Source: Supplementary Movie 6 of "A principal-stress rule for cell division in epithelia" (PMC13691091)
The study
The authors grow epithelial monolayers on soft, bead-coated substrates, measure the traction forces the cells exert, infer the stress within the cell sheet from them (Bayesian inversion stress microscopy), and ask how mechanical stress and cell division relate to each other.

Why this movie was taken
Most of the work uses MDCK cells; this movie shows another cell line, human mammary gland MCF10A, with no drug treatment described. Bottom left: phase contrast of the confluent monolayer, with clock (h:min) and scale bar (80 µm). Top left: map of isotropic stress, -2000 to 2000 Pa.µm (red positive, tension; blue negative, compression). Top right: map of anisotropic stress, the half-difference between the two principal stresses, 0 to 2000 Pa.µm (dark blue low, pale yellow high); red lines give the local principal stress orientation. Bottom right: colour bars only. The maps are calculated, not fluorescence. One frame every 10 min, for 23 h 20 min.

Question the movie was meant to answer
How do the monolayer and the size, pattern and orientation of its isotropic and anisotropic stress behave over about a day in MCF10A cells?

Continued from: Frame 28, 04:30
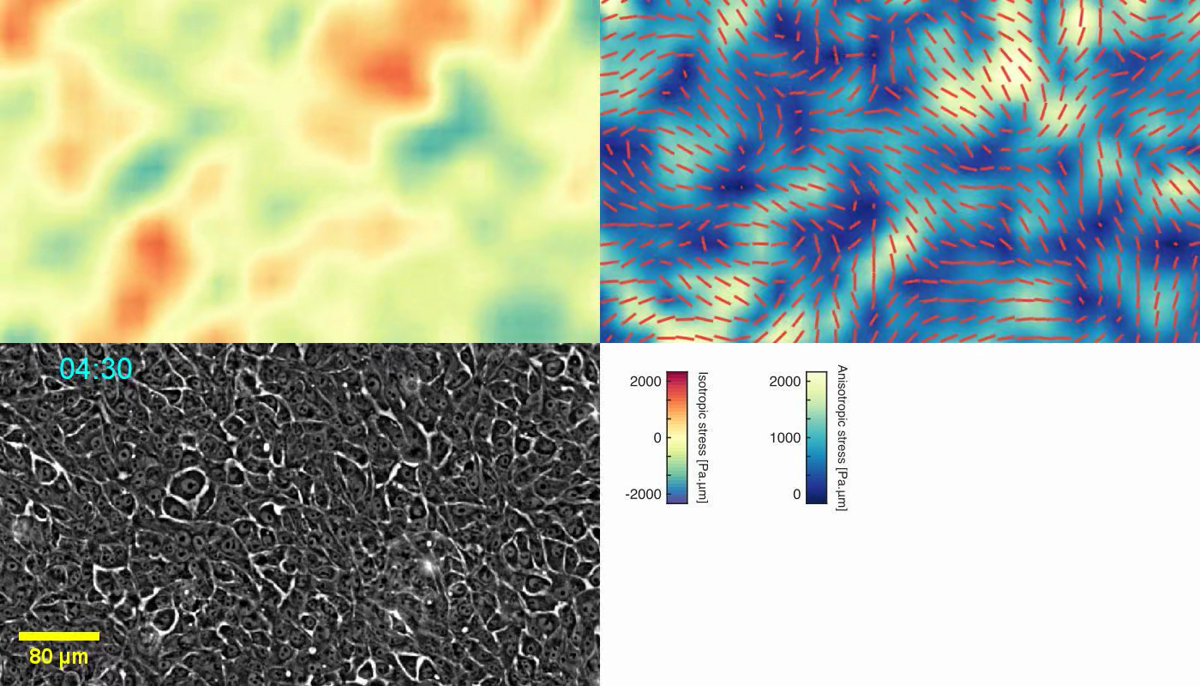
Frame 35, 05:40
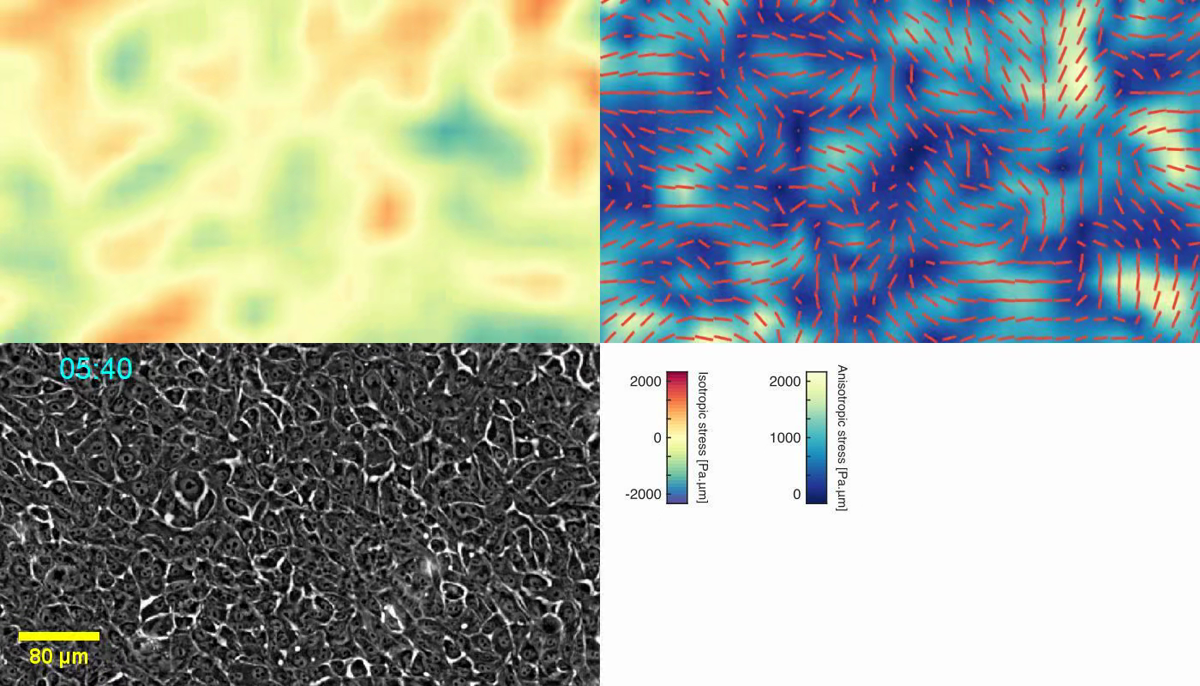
The sheet is unloading its strongest tension and ends the interval with weaker, more scattered stress. The upper-right tensile patch stays strong until 05:00, then fades sharply by 05:20, while the compressed pocket beside it persists and broadens. As at the earlier boundary, tension relaxes while compression outlasts it. Contractile pulling probably turns over faster than local crowding, though I cannot measure cell density here. The lower-left tension shifts to the sheet's lower edge and weakens, and a compact new focus emerges by 05:40 near the phase-bright cluster.

The central anisotropic domain, present for hours, splits at 05:00 and is essentially gone by 05:20, so its directional order was long-lived but not permanent. The loss is sheet-wide: mean anisotropic stress, near 1000 Pa.µm at the start, is about 660 by 05:40. Strong anisotropy survives beside the former upper-right patch, where axes are nearer vertical, and a new domain strengthens in the lower right.

The large outlined cell keeps its nucleus and has not divided after another 70 minutes, which supports interphase. Two other cells divide, at 05:00 in the lower mid-sheet and at 05:40 left of centre, but neither lies at the fading upper-right patch, so they do not explain its unloading.

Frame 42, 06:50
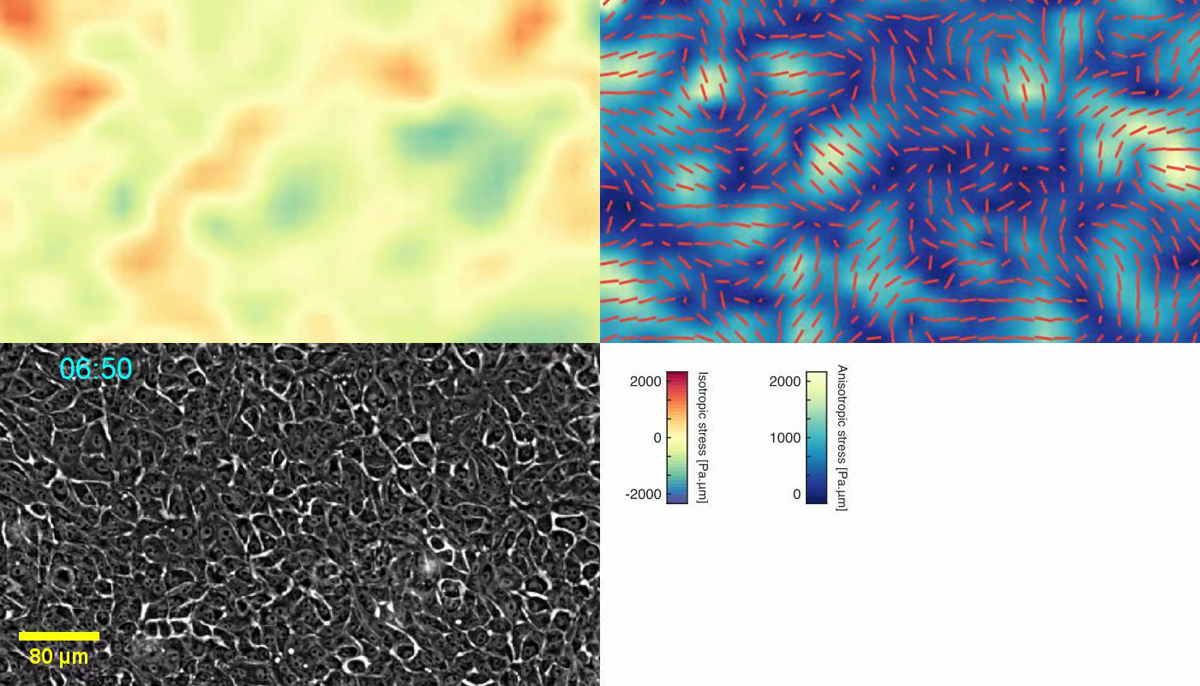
The sheet is re-tensing part of its left half: cells left of centre now pull along an oblique band where a compressed pocket had persisted. That pocket weakens first, small tension foci appear by 06:20, and by 06:40–06:50 they join. Meanwhile the focus beside the phase-bright cluster fades, so load is again being redistributed.

At the band's upper end, a compact anisotropic domain strengthens from 06:20 to 06:40 and then holds, its stress axis running across the band. The 01:50 band behaved likewise, which supports cells pulling side by side rather than as one cable. Lower in the sheet, two other directional domains decline.

The large outlined cell near this band enters mitosis and divides. Its nucleolus is lost from view by 06:00, a dark plate-like bar stands in the rounded cell at 06:10–06:20, and at 06:30 a bright cleft separates two bodies, which flatten within 20 minutes. It had shown a full bright outline for about two hours beforehand, so that outline did not mark mitosis. Two further cells split at 06:50, near the lower left and at the right margin.

The right-hand compression persists and extends downward, again outlasting nearby tension, but the left pocket's loss shows that compression can reverse within about an hour.

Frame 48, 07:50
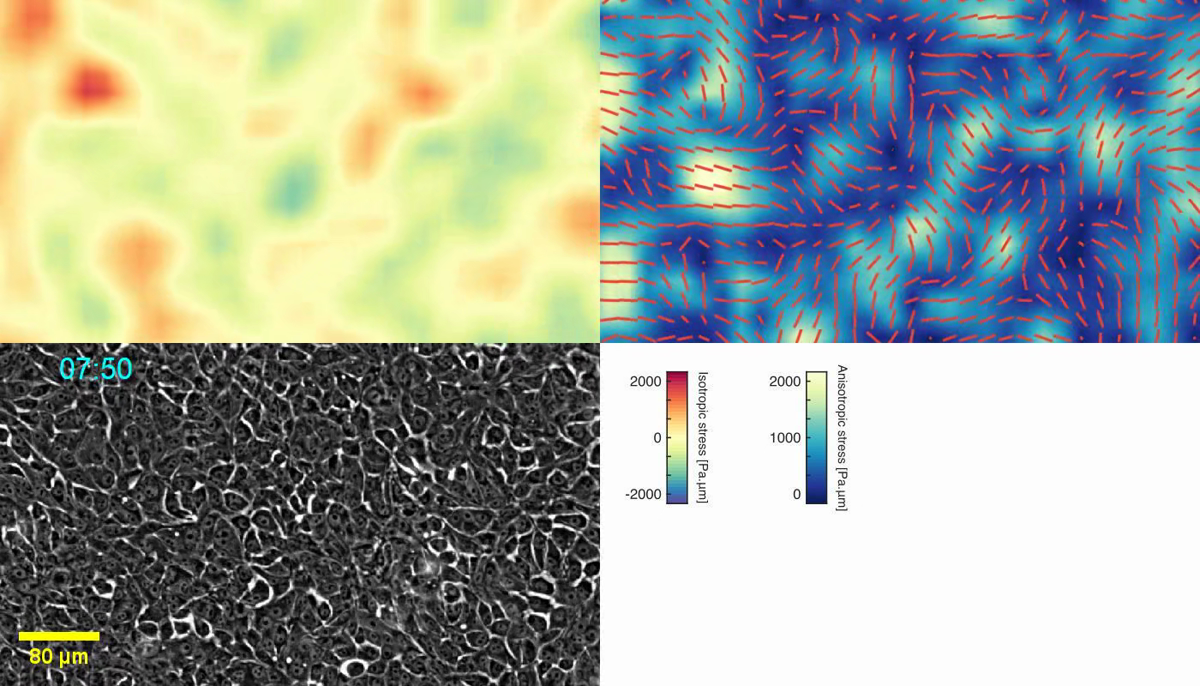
The sheet dissolves its left-of-centre tension band within about 30 minutes and concentrates load elsewhere. By 07:20 the band has broken up, leaving a focus that strengthens at its lower end by 07:50. Its anisotropic domain weakens more gradually and keeps its axis, so here again direction outlasts load.

Farther left, cells build a compact tension focus that climbs steadily from 07:20 to well above 1000 Pa.µm. Just below it, anisotropy jumps between 07:20 and 07:30 to near the top of its scale, then holds and broadens with a nearly horizontal axis. Isotropic stress there is close to zero, so these cells are probably pulled along one axis and squeezed about as hard across it; a neutral isotropic value does not mean unloaded cells.

The right-hand compression weakens and fragments, while the smaller central pocket persists. I see no clear division or loss at the rising focus, so changing contractility among neighbours is a plausible cause, though unproven.

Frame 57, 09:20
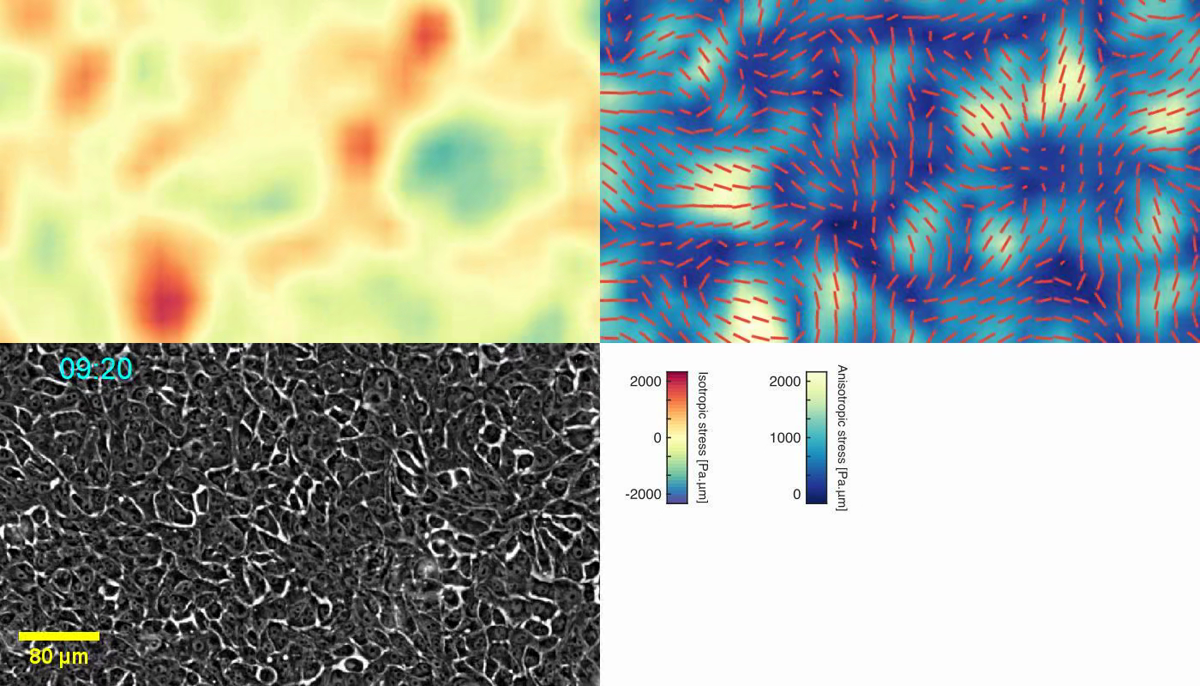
The sheet rebuilds a large squeezed region on its right and shifts its strongest pulling to the lower left. The right-hand compressed fragments rejoin by 08:00, so their break-up at 07:50 was only temporary. The pocket deepens by about 08:40 and persists, spanning over 100 µm. Its interior has low anisotropy at 09:20, so those cells are squeezed fairly evenly, while tension along its left side resolves into two foci. Contracting neighbours may be compressing this group; local crowding is an alternative.

The left tension focus peaks near 2000 Pa.µm at 08:20–08:30, then relaxes, but the horizontal anisotropic domain below it survives to 09:20, again outlasting nearby tension. The lower-left focus reaches about 2000 Pa.µm at the sheet's edge by 08:40, dips to about 1400 by 09:10, and returns to about 1900 at 09:20 as it extends inward. Anisotropy there is then similarly high along a tilted axis, implying nearly uniaxial pulling, though the border adds uncertainty. Cells at the left margin, left of centre and in the upper left split at 08:30, 08:40 and 08:50. None lies at the lower-left focus, so no division there explains its rise.

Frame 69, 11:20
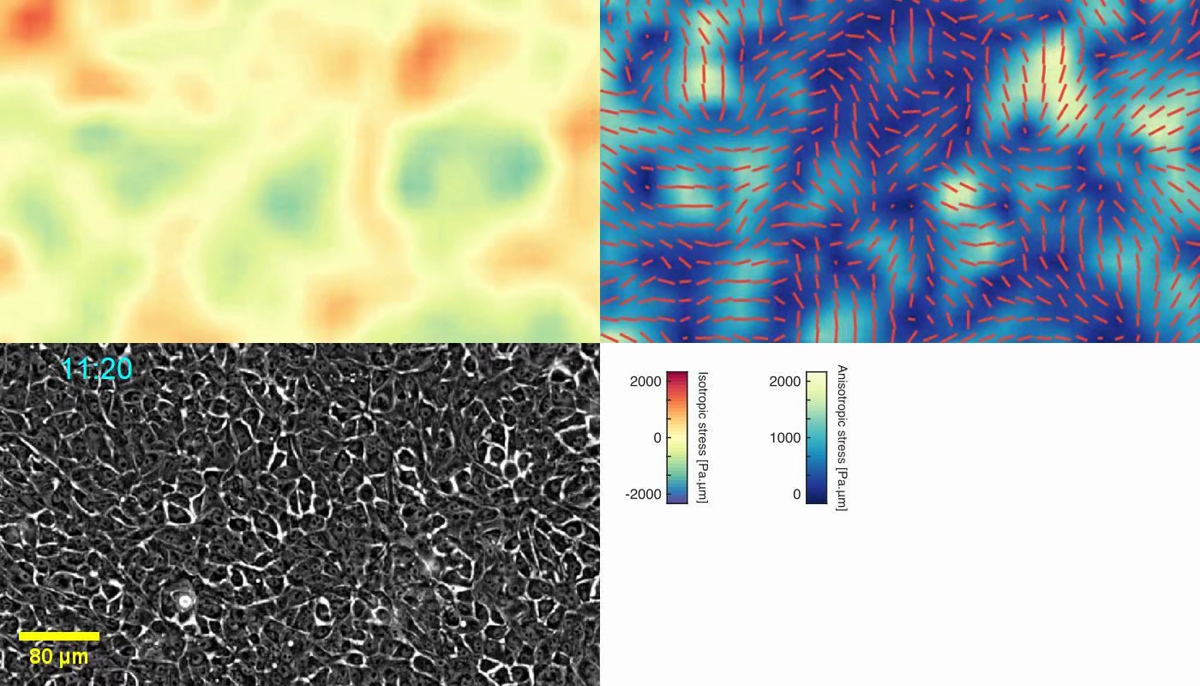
The sheet unloads its strongest tension gradually and ends the interval with squeezed groups on both sides of a weakly tense strip. The lower-left tension focus declines steadily from 09:40 and is nearly gone by 11:00. The anisotropic domain there turns from tilted to nearly horizontal, stays strong to about 10:20, then weakens, so directional pulling again outlasts isotropic load.

The right-hand compression has lasted over three hours, although it shallows, elongates and ends with two lobes. The central pocket deepens from 10:20, and a left one emerges by 11:20 as the long-lived horizontal domain weakens. Cells in the strip between the central and right pockets keep a compact anisotropic domain whose axis runs largely across it, again fitting side-by-side pulling. A few cells divide, clearly at 09:30, 10:10 and 11:20.

A bright round body with a halo settles near the former lower-left focus at 11:00 and stays there at 11:20. It probably did not come from the cells beneath it: a similar bright body lies at the right margin at 10:40 and in the lower mid-sheet at 10:50, about 200 µm further along each time. A loose cell, probably shed elsewhere, has most likely drifted over the sheet and landed. The focus had already faded, so it did not start the unloading.

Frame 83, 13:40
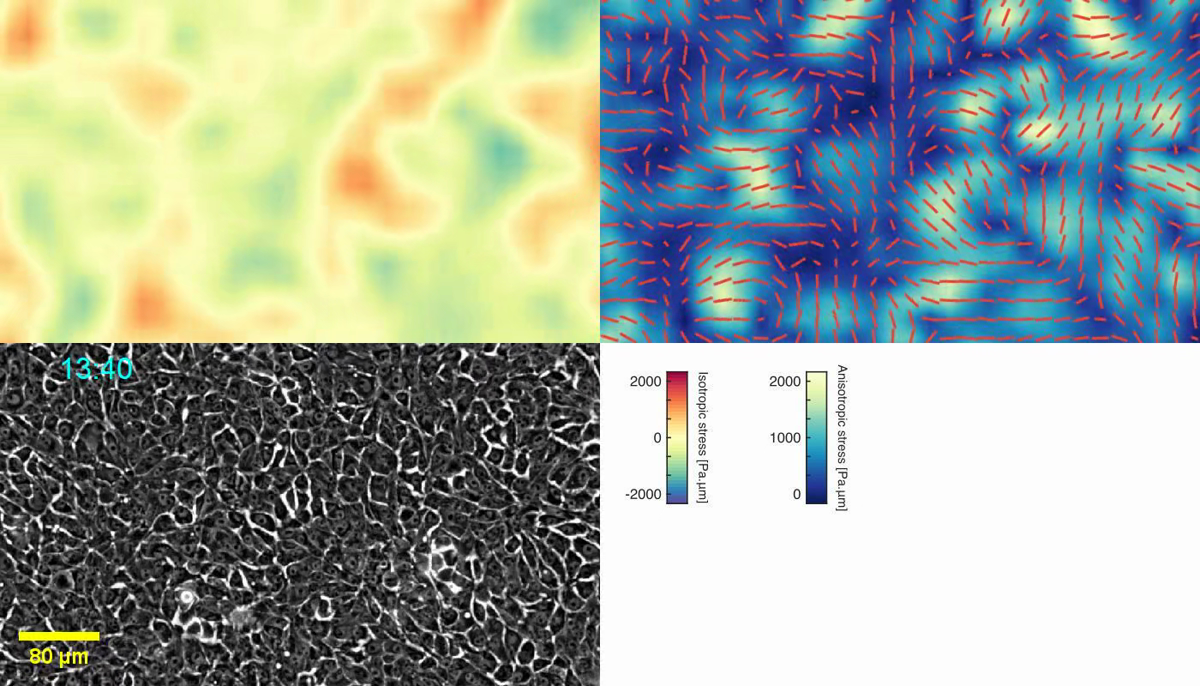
Cells in the strip between the central and right compressed pockets are rebuilding tension, now between squeezed groups that mostly shrink or fluctuate. A focus appears there by 12:30, strengthens by 13:20, and by 13:40 joins tension above it in an oblique band. The strip's anisotropic domain fades by 12:10, then returns with its axis turned but again largely across the band, so side-by-side pulling can re-form after decaying. From 12:30, cells beside this focus gain thick bright outlines around a formerly hazy spot. Rounding or loss of a cell could alter contacts there, but I see no clear extrusion.

The sheet is dividing more often: at least a dozen cells round up and split, scattered through tense, neutral and compressed regions. Two divide in or beside the strip, at 11:40 and 12:30, around the time its tension returns, but the link is only spatial.

In the lower left, anisotropy is already strong at 12:50 and peaks near 13:20, when a clear tension focus is present; direction may therefore precede as well as outlast isotropic load. The left near-horizontal domain also re-strengthens, so its earlier weakening was temporary.

The right compression narrows but has persisted for over five hours. The haloed body has stayed single and in place since 11:00, as a loose or dying cell stuck to the sheet would.

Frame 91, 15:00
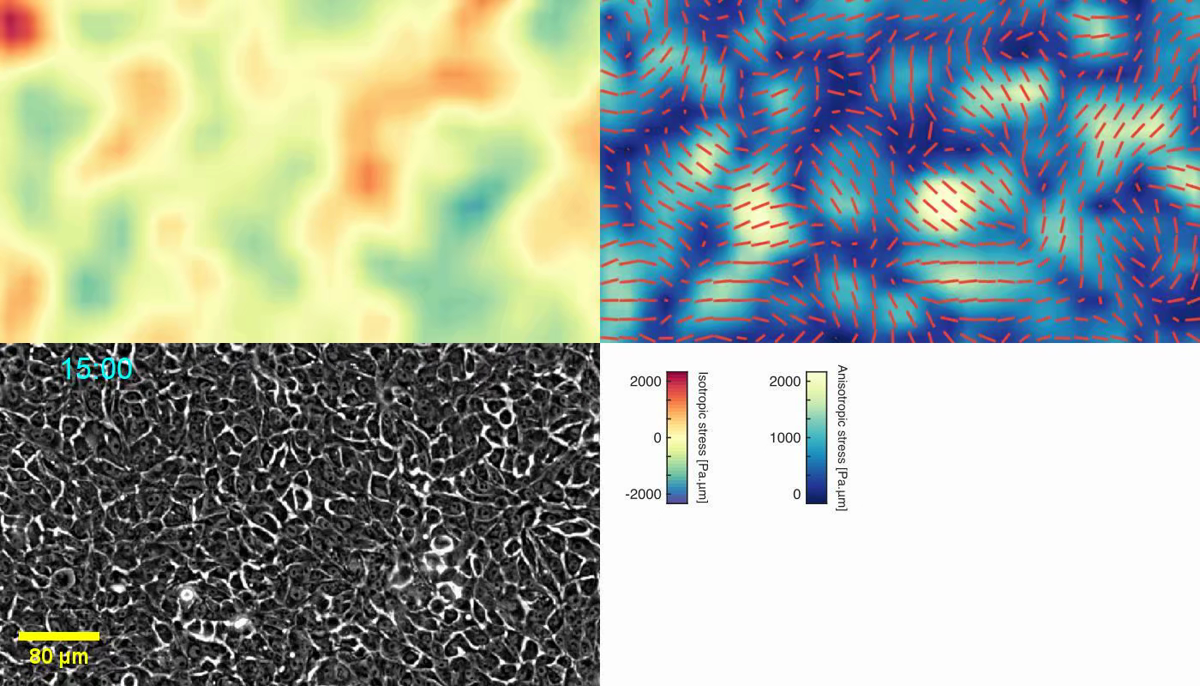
Cells in the central-right strip concentrate pulling along one axis while the squeezed region beside them expands. The strip's tension band persists, and the compact anisotropic domain at its lower focus climbs from 14:10 to near 2000 Pa.µm by 15:00 with its tilted axis kept. Isotropic tension there rises much less, so directional pulling grows without an equal rise in overall stretch.

The right-hand compression, which had been narrowing, elongates by 14:20, spreads downward and deepens beside the cluster of thick-outlined cells. Cells divide inside this squeezed region: one at the cluster's edge rounds by 14:10 and splits at 14:40 where stress is near −1000 Pa.µm, and another splits just below the cluster at 14:20. Rounding and new daughters may add to the crowding, though compression could equally have come first. Crowded epithelia can also extrude cells (PMC4337653), but I see no clear loss here. At least four other cells divide elsewhere.

Near the central compressed pocket, a hazy spot condenses by 14:20 into a compact bright body that persists, probably a dying or extruded cell. Lower-left tension fades by 14:20, while the left anisotropic domain keeps its near-horizontal axis. Strong corner tension appears only at 15:00, at the uncertain border, so I give it little weight.

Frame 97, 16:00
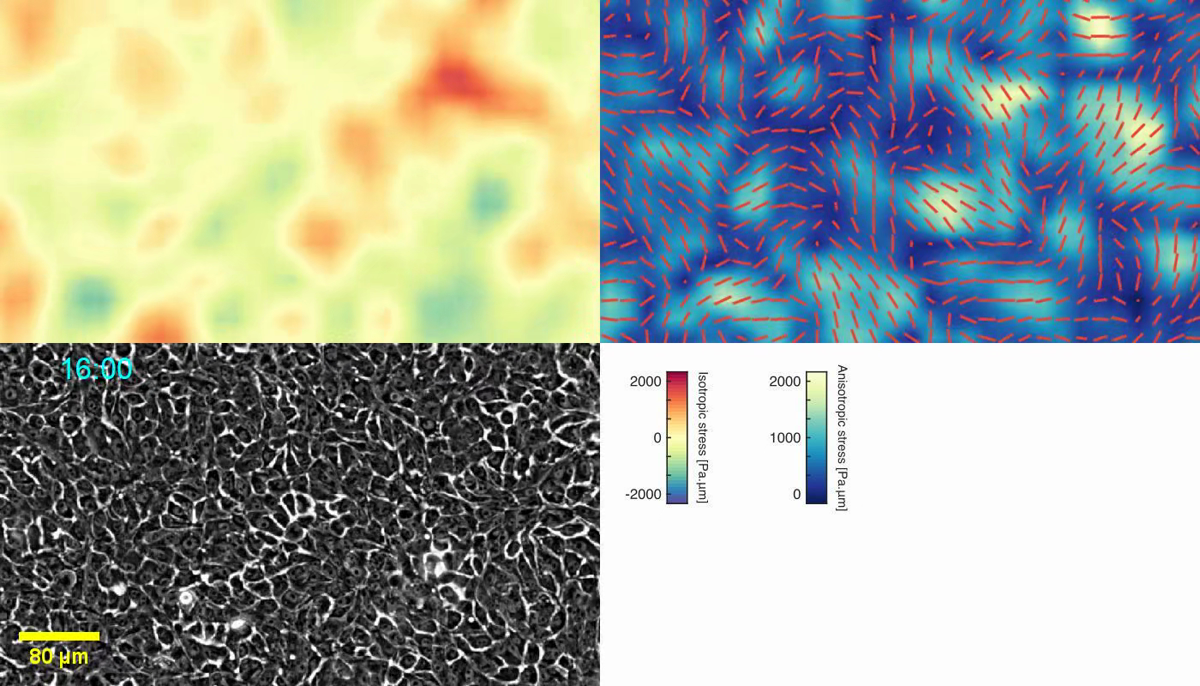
The sheet gathers its right-hand tension into one strong focus while the oblique band breaks up and the squeezed region beside it shrinks. The upper end of the band climbs from 15:10 to about 1700 Pa.µm, but anisotropy at its core is only low to moderate and concentrates on its flanks. Cells there are probably pulled in several directions at once, unlike the lower strip, where the compact anisotropic domain weakens from its peak but keeps its tilted axis.

The right-hand compression narrows to two smaller pockets by 16:00, as the adjacent cluster loses several large rounded outlines. One rounded cell at its edge becomes a bright, ringed body, apparently paired at 15:20, and is probably dividing; the others may be respreading, and no extrusion is clear. Four cells elsewhere clearly split between 15:30 and 16:00, including one in the mid-sheet below the focus.

The left near-horizontal domain drops sharply between 15:10 and 15:20, ending hours of persistence, and a steeply oriented one grows in the lower sheet from 15:30. The 15:00 corner tension vanishes within ten minutes. The haloed body remains single and in place after five hours.

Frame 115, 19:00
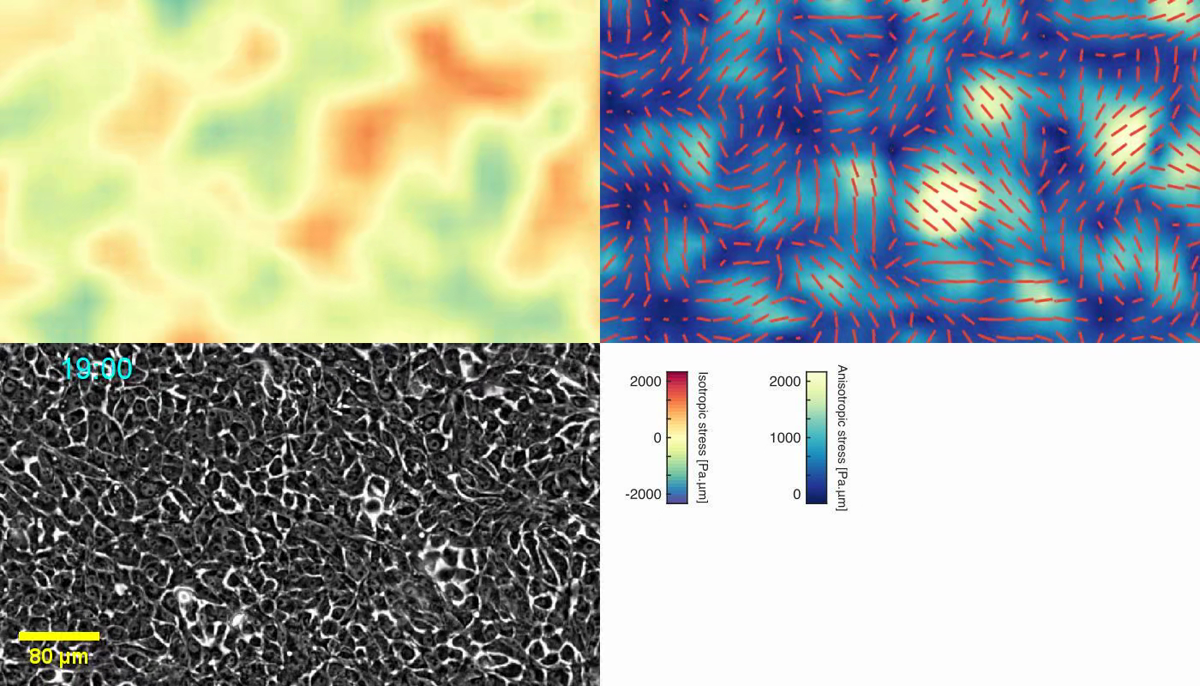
The sheet rebuilds its oblique tension band by spreading the load held in one strong focus across many neighbouring cells, so the 16:00 break-up was temporary. By 16:30 tension links the upper focus to the lower strip. The peak then falls and shifts toward mid-band by 17:30, and a weaker, continuous band over 150 µm long largely persists to 19:00.

The strip's anisotropic domain dips around 17:00–17:30, then recovers and broadens to near 2000 Pa.µm. Its axis still runs across the band, again fitting side-by-side pulling, and directional load rises even as isotropic tension eases.

On the other side of the right-hand compression, tension builds by about 18:30. Pulling from both flanks may squeeze the cells between.

The sheet goes on proliferating: at least a dozen cells round up and split over these three hours, including two in moderately compressed surroundings beside the thick-outlined cluster, at 17:00 and 17:50. The cluster itself again shows large rounded cells, which favours reversible shape change over the cell loss I considered. Within the band, one cell rounds up by 18:40 inside a thick bright border and is still round at 19:00, probably in mitosis. The haloed body remains, with neighbours now thickly outlined.

